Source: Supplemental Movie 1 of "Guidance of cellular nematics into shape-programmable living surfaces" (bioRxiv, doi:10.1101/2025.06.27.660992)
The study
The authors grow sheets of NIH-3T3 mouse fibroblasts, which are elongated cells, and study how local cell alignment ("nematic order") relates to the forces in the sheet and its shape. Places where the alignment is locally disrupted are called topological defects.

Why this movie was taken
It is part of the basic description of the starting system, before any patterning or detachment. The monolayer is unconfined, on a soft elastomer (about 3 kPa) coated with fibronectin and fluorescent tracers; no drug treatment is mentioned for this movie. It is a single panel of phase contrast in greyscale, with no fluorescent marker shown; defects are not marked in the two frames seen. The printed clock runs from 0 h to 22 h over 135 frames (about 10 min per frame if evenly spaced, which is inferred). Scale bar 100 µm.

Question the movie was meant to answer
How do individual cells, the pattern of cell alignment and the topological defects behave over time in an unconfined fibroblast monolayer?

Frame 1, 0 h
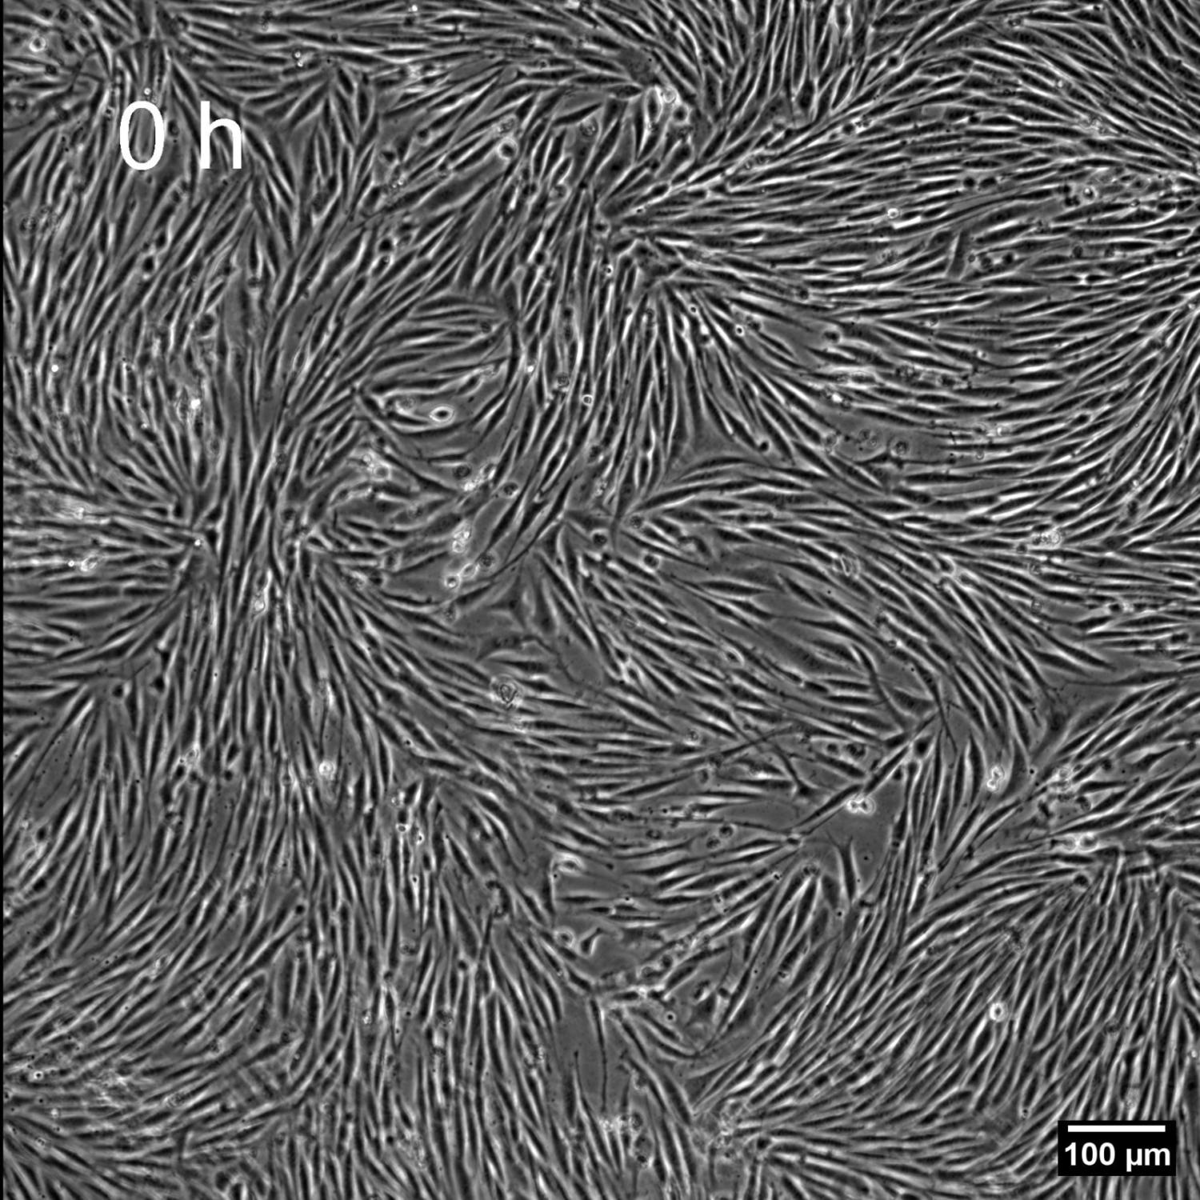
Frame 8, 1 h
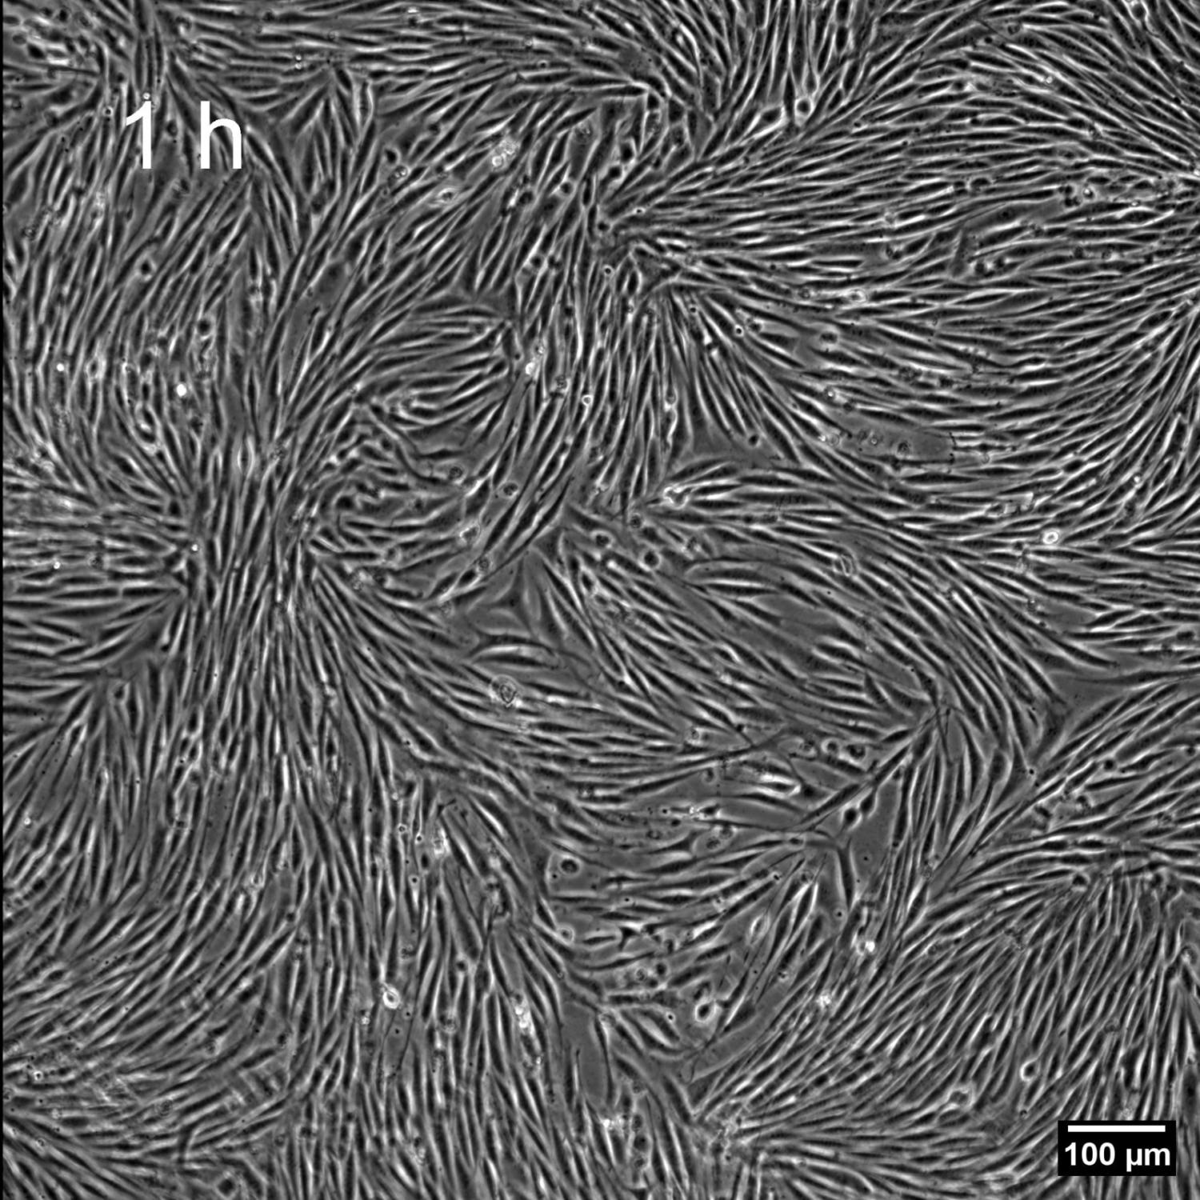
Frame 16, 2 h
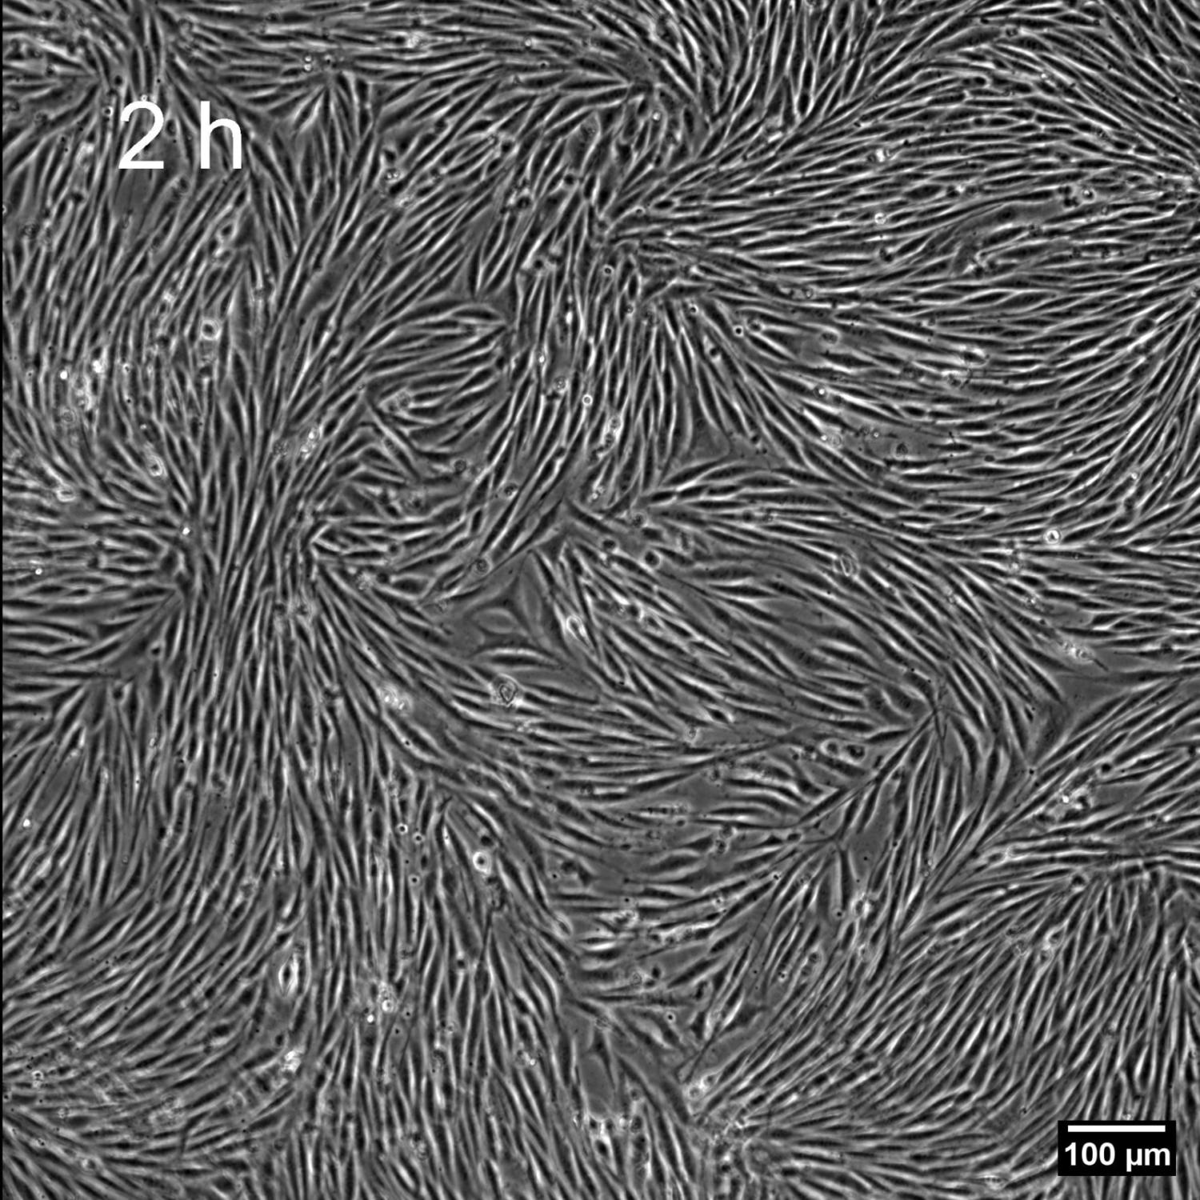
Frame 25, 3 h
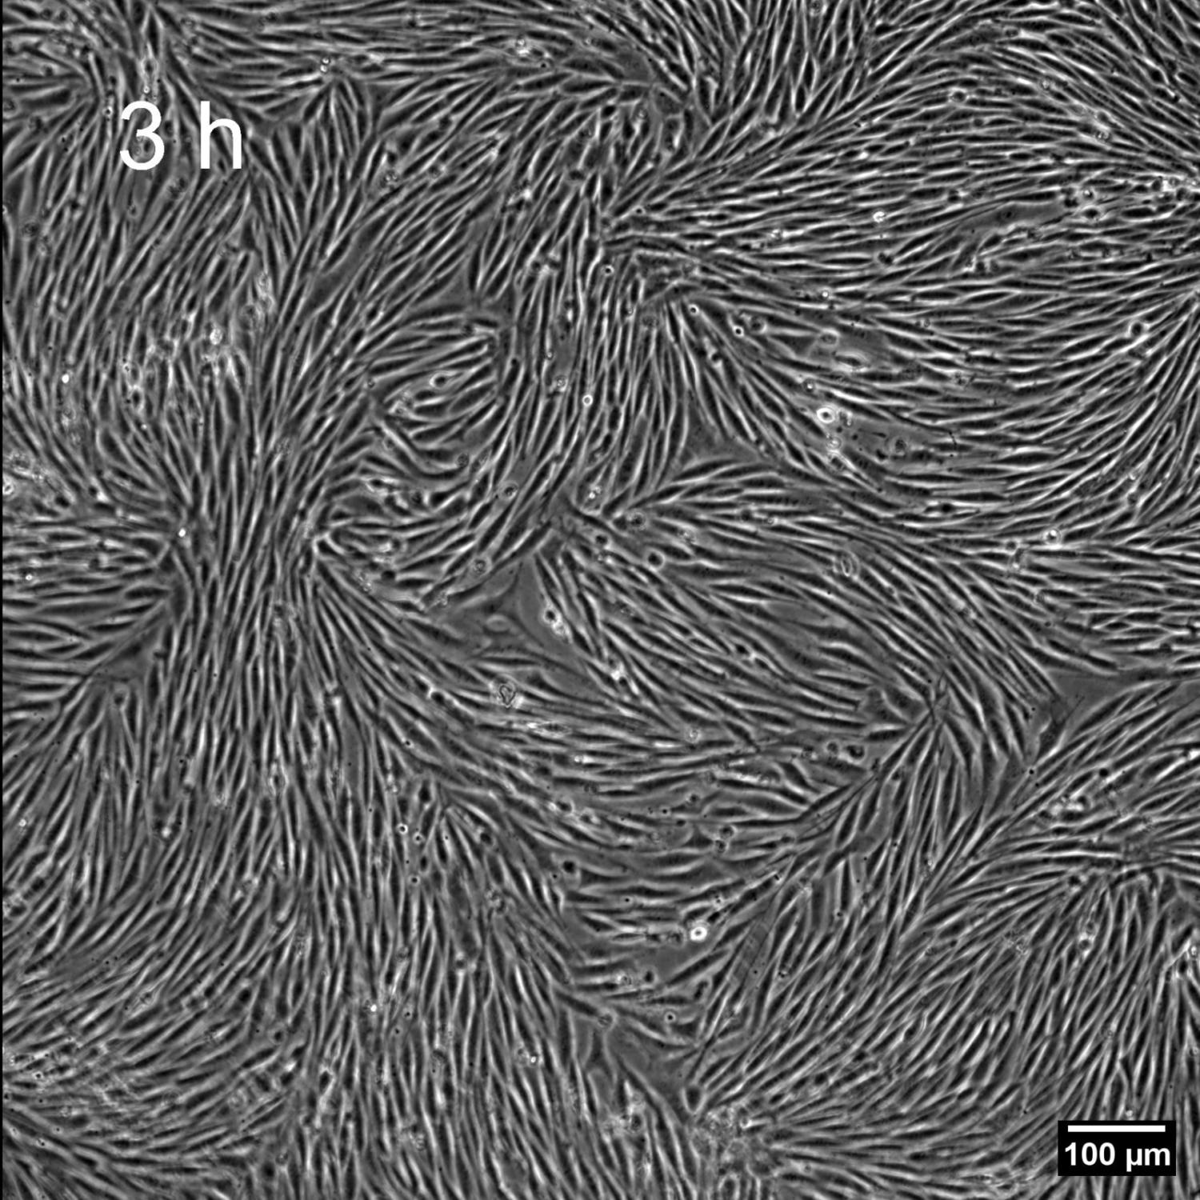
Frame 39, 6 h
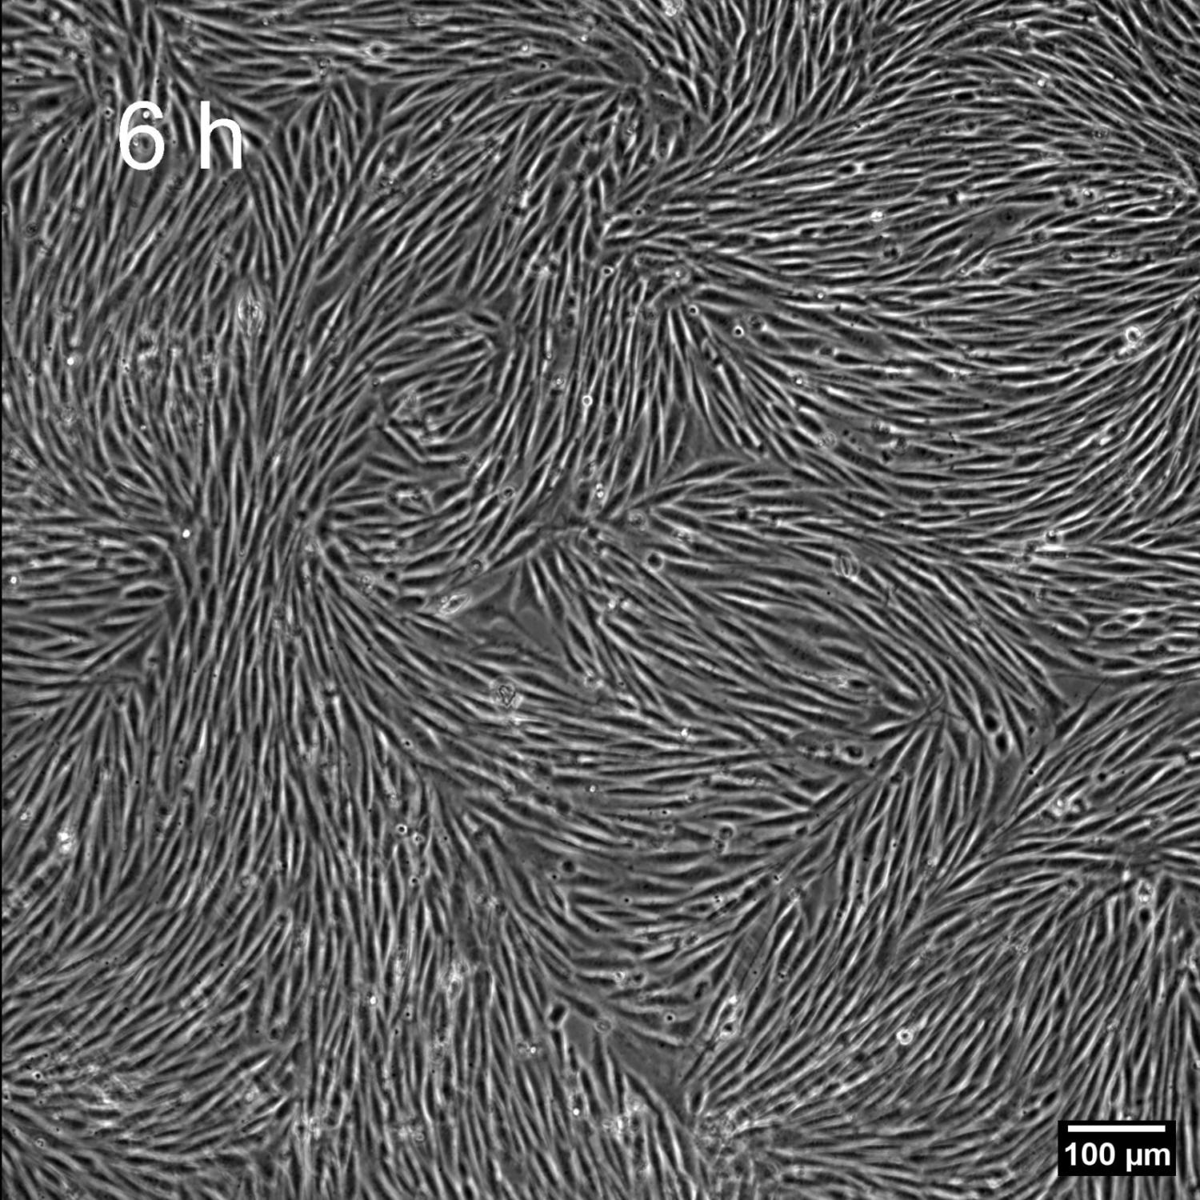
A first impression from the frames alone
Head-to-head +1/2 fans retreat toward their own tails, the direction expected for contractile activity. Seen: the cells of each fan point into the flank of the column, so each comet head faces the column and the tails point away. Both tips end farther apart than they began; the earlier estimate is about 155 to 200 µm, in steps, against only about 4 µm of field drift. Each defect has therefore moved tailward. Established: in active-nematic theory, +1/2 defects move toward the head in extensile systems and toward the tail in contractile ones. Inference: the direction may report net contractile stress, an explanation not considered in the notes. Elastic repulsion between like defects and widening of the column by division predict the same direction, so this pair alone cannot decide. The stepwise movement also suggests episodic release from pinning.

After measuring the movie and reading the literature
"Pinned" fibroblast defects creep slowly toward their tails
In one movie of a fibroblast sheet whose alignment faults were described as pinned, two comet-shaped faults facing each other moved apart tail-first by about 35 µm in 22 hours, and cells at 7 of 8 such faults drifted slowly the same way, as already reported in contractile sheets of muscle-precursor cells.

The tests that would settle the cause, long attached sheets with myosin or division blocked and bead maps of this field, are not available, so what follows separates a seen movement from an untested mechanism.

Seen: two comet-shaped alignment faults (+1/2 defects) face each other head-to-head across a column of fibroblasts, tails pointing away. Their cores move from about 160 to 197 µm apart over 22 h, against about 3 px of field drift. Each ends 19-25 px tailward at moderate smoothing, 9-16 px at fine smoothing, with sideways shifts as large. The gap rises and falls, so clean steps are not shown.

The core positions of the other +1/2 defects do not settle direction: 7, 6 or 5 of 9 end tailward depending on smoothing, and -1/2 cores shift as far. Tissue flow is clearer. At 7 of 8 +1/2 defects in this movie the mean flow at the core is tailward; the average is 0.59 ± 0.10 µm/h, with 0.04 ± 0.09 sideways, and no random draw matched it. Other window sizes and lags give about 0.8 µm/h. Outside the pair it is 5 of 6, and 2 of 3 if those near the top edge are also left out. One defect does not flow, and some cores do not follow their flow.

Inferred: contractile stress slowed by friction is the best single cause, about 65%. One defect flows tailward although an opposite-sign neighbour ahead should attract it headward, and outward flow beside the column is confined to the defect rows, unlike uniform widening. Repulsion and early gap filling may contribute to the pair. With blebbistatin 3 of 3 defects recoil headward, which shows earlier tailward pull but is not a repeat. The patterned defect in Movie S6 moves tailward with its whole panel, so I count no like-for-like repeat.

The paper calls the defects pinned and shows contractile traction, tension, and tailward motion after detachment, traction over time and recoil. I found no drift or flow for the untreated attached sheet. "Pinned" remains a fair approximation. Flow falls from about 0.9 to 0.3 µm/h by thirds while published traction rises after 8 h; growing matrix friction could explain this but was not measured, and early gap filling could too.

The behaviour is known: chick myoblasts (PMC13594122) and C2C12 cells (PMC10019763) show tailward flow and tail-first motion with matrix-held defects. What is left is a slower, nearly arrested case in one NIH-3T3 movie.

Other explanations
1. Uniform widening of the column by division (about 10% as main cause): predicts outward flow along both flanks. Outward divergence is confined to rows y about 540-620; at y 760-920 it is near zero or not diverging, and at y 300-360 it is mostly one way. Local division near cores was not counted.
2. Elastic repulsion (about 20% as main cause of the pair's separation): right direction for the pair, does not explain tailward flow at (915,719). At (673,293) the tail points toward a -1/2, so attraction predicts the same direction and this defect does not discriminate.
3. Filling of early gaps (about 15% as main cause): gaps are seen in the right fan's tail at frame 1 and flow is fastest in the first third, which favours this; flow continues more weakly after closure.
4. Extra elastic pull on the substrate as traction grows: probably a few µm at most (inference: total recoil 10-14 µm over about 9 min in a check, traction change under two-fold); cannot alone give 20-25 µm.
5. Drift or tracking artefact: drift is about 3 px and the two cores move oppositely, but tracking error makes the size of each shift uncertain.
6. Episodic release from pinning: not shown; the gap moves both ways.

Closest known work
Nearest: PMC13594122 (passages opened): primary chick myoblasts on 15 kPa PDMS; PIV flow toward the tail of +1/2 defects and "slow displacement of +1/2 defects in the direction of their tail"; matrix remodelling stabilises defects. Same: direction, contractile reading, proposed slowing by matrix. Differs: fusing myoblasts, annihilating defects.
PMC10019763 (passages opened): C2C12; tailward core flow, +1/2 move "tail first" (about 20 µm/h for motile ones), and stationary defects (<10 µm/h) with head inflow but no tail flow.
What is left as new: the same sign at about 0.6-0.8 µm/h in one NIH-3T3 sheet called pinned.
PMC8791053 and PMC9929493 (not opened; search openings only): theory of +1/2 self-propulsion with friction and sign of activity.
Duclos et al. 2017 on spindle-shaped cells is a lead from memory, not found by search.

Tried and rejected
Core drift of all +1/2 defects as proof: inconclusive, depends on smoothing, and -1/2 cores shift as far. First full-resolution tracking gave no output, rerun at half resolution. Movie S2 as repeat: no usable defects. Movie S6 as clean repeat: confounded by whole-panel motion and closure. Clean stepwise release: not shown. Uniform column widening: does not fit the flow profile.

